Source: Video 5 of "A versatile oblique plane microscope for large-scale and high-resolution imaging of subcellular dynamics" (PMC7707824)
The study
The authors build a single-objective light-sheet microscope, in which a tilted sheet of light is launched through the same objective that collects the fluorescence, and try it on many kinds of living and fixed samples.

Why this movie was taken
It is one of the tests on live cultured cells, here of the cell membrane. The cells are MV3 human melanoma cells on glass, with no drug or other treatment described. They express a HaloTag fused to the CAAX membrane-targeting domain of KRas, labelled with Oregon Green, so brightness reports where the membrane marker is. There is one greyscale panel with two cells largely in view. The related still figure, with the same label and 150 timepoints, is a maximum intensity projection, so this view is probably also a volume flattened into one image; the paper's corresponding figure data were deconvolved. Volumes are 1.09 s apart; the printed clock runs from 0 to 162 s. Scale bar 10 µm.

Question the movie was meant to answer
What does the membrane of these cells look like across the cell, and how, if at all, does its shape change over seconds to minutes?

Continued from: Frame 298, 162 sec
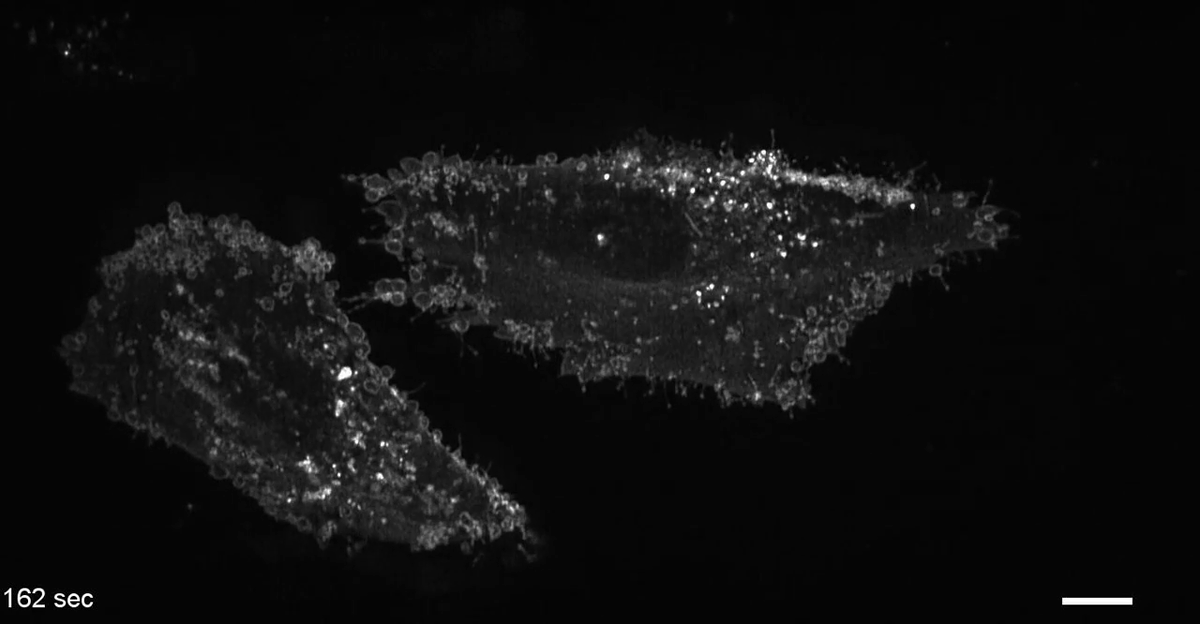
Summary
These MV3 cells keep a steady overall shape while their surface membrane continually reshapes. The KRas CAAX marker outlines spread cell bodies edged with ring-like blebs and thin filaments. Filaments move fastest: one folds against the lower-left cell between 0 and 4 s, and others swing within seconds, mostly by pivoting or curling rather than by growth. A fibre reaching between the cells becomes slack after 20 s, is straight by 87 s and no longer bridges the gap at 93 s, with no visible shift of either body. The two fibres that remain turn beaded between about 117 and 123 s.

On the lower-left cell's gap-facing margin, one bulge shrinks at 18 to 24 s and another expands at 36 to 41 s, then breaks into smaller rings. A third rises from about 66 s, peaks as a 3 µm dome at 80 to 84 s and is flat by about 145 s. Blebs arising at 62 to 69 s and 117 to 124 s persist to the end, and one rising at 97 to 114 s shrinks but is still present. Fast expansion and slow clearance fit pressure lifting membrane off the cortex, followed by actin and myosin repair, though neither pressure nor cortex was imaged. Most bright puncta, probably endosomes or lysosomes, stay within a micrometre or two of their starting places.

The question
The membrane is rough across both cells, with rounded blebs crowding the margins, filaments projecting from them and puncta clustered over parts of the bodies (0 s). Its shape changes locally: filaments reposition within seconds, blebs rise over roughly 5 to 20 s, and they clear over tens of seconds or outlast the movie. The bodies neither migrate nor clearly change outline (compare 0, 93 and 162 s).

The movie answers the question clearly for marginal shape and timing, but only partly for the whole surface. If flattened, as is likely, it hides height and can confuse overlap with contact or splitting. It does not show what drives the changes.

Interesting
1. The two remaining fibres between the cells change from smooth to beaded within about 10 s, after 114 s, and stay beaded to 162 s. A straight rod elsewhere stays smooth, so image quality is an unlikely cause. Membrane tension, protein clustering or loss of an actin core could produce it, and light stress may contribute. Sure of the beading, unsure of the cause. Repeat at lower light dose with actin labelled in the fibres.

2. Three blebs rise in turn along the gap-facing margin, starting at about 36, 66 and 97 s, each 2 to 4 µm nearer the spanning fibres than the last. Detached cortex may leave its neighbourhood weak, but other blebs (62 to 69 s, 117 to 124 s) arise elsewhere. Low to moderate confidence. Test for ordered against random placement in more cells, and image ezrin, which links membrane to cortex, during expansion.

3. A straight rod about 4 µm long beside the neighbour's nucleus nearly keeps its position and angle from 0 to 162 s, unlike the swinging filaments. It could be an anchored surface filament, a membrane fold, a tubular organelle or, less likely, a primary cilium. Sure of its persistence, not its identity. Check its height in the volume and stain for acetylated tubulin and ARL13B.

